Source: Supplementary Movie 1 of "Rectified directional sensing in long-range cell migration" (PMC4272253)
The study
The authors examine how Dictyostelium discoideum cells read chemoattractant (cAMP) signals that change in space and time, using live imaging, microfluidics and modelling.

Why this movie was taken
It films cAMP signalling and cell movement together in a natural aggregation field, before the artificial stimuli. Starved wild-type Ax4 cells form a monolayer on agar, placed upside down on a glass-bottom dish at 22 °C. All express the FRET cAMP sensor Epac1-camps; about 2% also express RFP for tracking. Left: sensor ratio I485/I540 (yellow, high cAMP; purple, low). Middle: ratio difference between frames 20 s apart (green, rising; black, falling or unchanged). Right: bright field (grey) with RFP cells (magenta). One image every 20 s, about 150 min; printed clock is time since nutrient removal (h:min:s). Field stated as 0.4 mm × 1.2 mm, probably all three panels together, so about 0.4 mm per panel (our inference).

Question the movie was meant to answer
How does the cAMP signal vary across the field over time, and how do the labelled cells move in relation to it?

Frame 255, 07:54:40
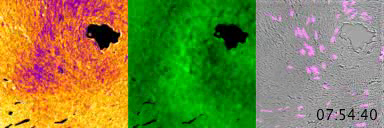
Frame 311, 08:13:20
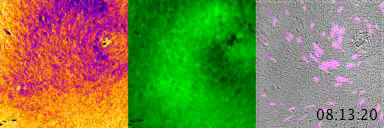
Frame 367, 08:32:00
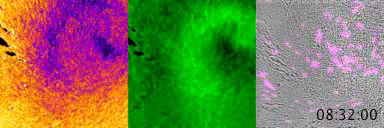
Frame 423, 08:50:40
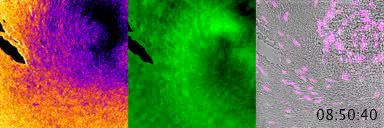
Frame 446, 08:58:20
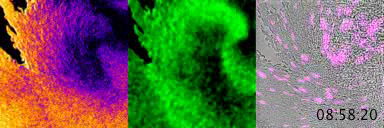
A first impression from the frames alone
Similar periods give shallow pulses before the hole closes and deep pulses in the mound. Seen: at 07:42-07:54 (intervals 3.5-4 min) the difference map is pale and the Epac1-camps low phase is incomplete. At 08:37-08:50 (about 3 min 40 s) falling and rising crescents are strong and the low phase is very deep. Interval alone therefore does not set pulse depth. Inference: between these times the cells may have gained faster cAMP removal or stronger recovery, or crowding may raise local secretion and degradation. Nearness to the core and cell stacking could also contribute.

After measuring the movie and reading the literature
Signal pulses deepen abruptly without slower beating
In one filmed field of gathering slime-mould cells, the travelling chemical pulses were about 1.65 times deeper late than early at nearly the same beat, and the lasting change came as one outward-moving step in 102 of 117 small regions, 82 of which had not had a longer pause beforehand.

What could not be tested comes first: one field only, no cAMP-insensitive sensor, no phosphodiesterase mutant, and no cell tracking. The paper's other two movies contain no natural waves. Causes below are inference.

As starved Dictyostelium cells gather they relay cAMP in ever faster waves, and faster waves leave less time to recover, so shallow pulses are expected. The first reader noticed shallow pulses around a central hole but deep ones later in the mound at a similar interval.

The comparison largely holds. A fixed kernel turns the left panel into the authors' difference map until about frame 370, so the display was not rescaled, though that map is smoothed in time and pales fast waves. At matched place and period (3.58 v 3.75 min), late pulses are 1.65 times deeper, above 1 in 95% of 95 blocks at 100-240 µm. The effect is not established within 100 µm of the core or beyond 300 µm. Most of the 'very deep' low phase is a falling local mean, which also leaves sensor compression only partly excluded: in a regression the mean absorbs most of the late effect.

The change is not gradual. Depth falls around frame 200-215, jumps near 290-300 as the hole closes, decays, then jumps again at 338-348 and persists. A rise of at least 1.5 times is met in 106 of 108 blocks at the first jump and 102 of 117 at the second, against 28 of 108 and 20 of 82 in control windows. At the second jump, 82 of 102 blocks had no longer pause beforehand; at the first, only 58 of 106, so ordinary recovery after a pause may explain about half of that one. The second step moves outward at about 53 µm/min, near ordinary wave speed. RFP-marked density shows no step.

Winding about the pivot is mostly zero in the shallow stretch 318-337 and exactly one turn in all frames 338-370, but is inconsistent at some later frames and unreliable before 290. The core slows from 8.4 to about 11 frames at the same time, so winding and rate are confounded. I favour re-formation of a single rotating arm as the cause of the second jump (about 0.45), perhaps held by maturation.

The source paper plots early 6-10 min waves only (Fig. 1, Supplementary Fig. 2). Ring collapse and spiral transitions are known (PMC10027319), as are small pulses on a high base without RegA (PMC6478855). What remains as possibly new is the one-wave step in depth at nearly equal interval, seen in one field.

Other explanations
1. Gradual gain of cAMP removal or recovery (first reader). For: RegA is reported strongly upregulated at late aggregate/mound stage and regA- shows small pulses on a high base (PMC6478855); the local mean falls steadily. Against: the change is stepwise and the first rise reverses within about 10 min. About 0.2 as main cause; likely a contributor.

2. Ordinary recovery after a longer pause. For: 48 of 106 blocks in the first jump and 20 of 102 in the second had a longer preceding interval, and depth rises with interval within the early stage. Against: the 58 and 82 others, and the equal-period comparison. Sufficient for part of the first jump; about 0.1 for the lasting change.

3. Sensor compression at a high mean. For: in regression the mean absorbs most of the late effect (late term 10.7 of 73; mean -18 per 100; late and mean collinear); at matched mean 65 v 91 but at different distances, 165 v 220 µm. Against: frames 150-203 reach the same peaks with amplitude 163; at 180-240 µm amplitude goes 62 to 93 while the mean goes 44 to 47. Not excluded, about 0.13.

4. Crowding. For: RFP area rises near the pivot. Against: at 120-180 µm it was falling across the jump, with no step. About 0.07 alone.

5. Display rescaling: excluded to about frame 370. Stacking, focus or spectral drift: could cause the falling mean, unlikely for the step, not tested, about 0.05.

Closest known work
Nearest: PMC10027319 (eLife 2023; opened in passages). Wave circulation, ring collapse, a model spiral pinned to a hole, rising excitability and frequency, later single- to multi-armed transition with loss of the phase singularity; density rejected as driver. Same: hole/ring closing, core reorganisation, shortening period. Left as new: pulse depth differing at equal interval, and a one-wave step in depth; passages read do not report it and its Fig. 10 images are intensity-normalised. I did not read that paper in full.

PMC6478855 (opened): FRET waves in streams and mounds; regA- has high base, short period, small pulses. Differs: a mutant, no within-field step.

PMC6345914 (opened in passages): period 5.6, then 2.5 (loose mound), then 4.7 min (tight mound). Same: period shortens then partly recovers. Differs: no depth at matched interval in passages read.

PMC4938087 (opened in passages): response attenuates below 3 min stimulus intervals; interval-dependent depth is ordinary.

PMC11829771, PMC13097057 (opened): GtaC shuttling amplitude falls with frequency; downstream readout, not cAMP depth.

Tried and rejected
My first draft said both deep pulses follow short intervals. The full count does not support this for the first jump (58 of 106), so the claim is narrowed to the second. The ImageJ Fire table fitted the colours poorly. An apparent loss of middle-panel gain after frame 200 proved to be period-dependent smoothing. Pooled amplitude-interval curves mix distances and core phases. Small-ring winding was mixed, so a larger contour was used. A two-armed spiral around the hole (winding -2, frames 202-230) is not claimed, because the contour grazes the hole. 'Hole' area after frame 380 is black mound signal.

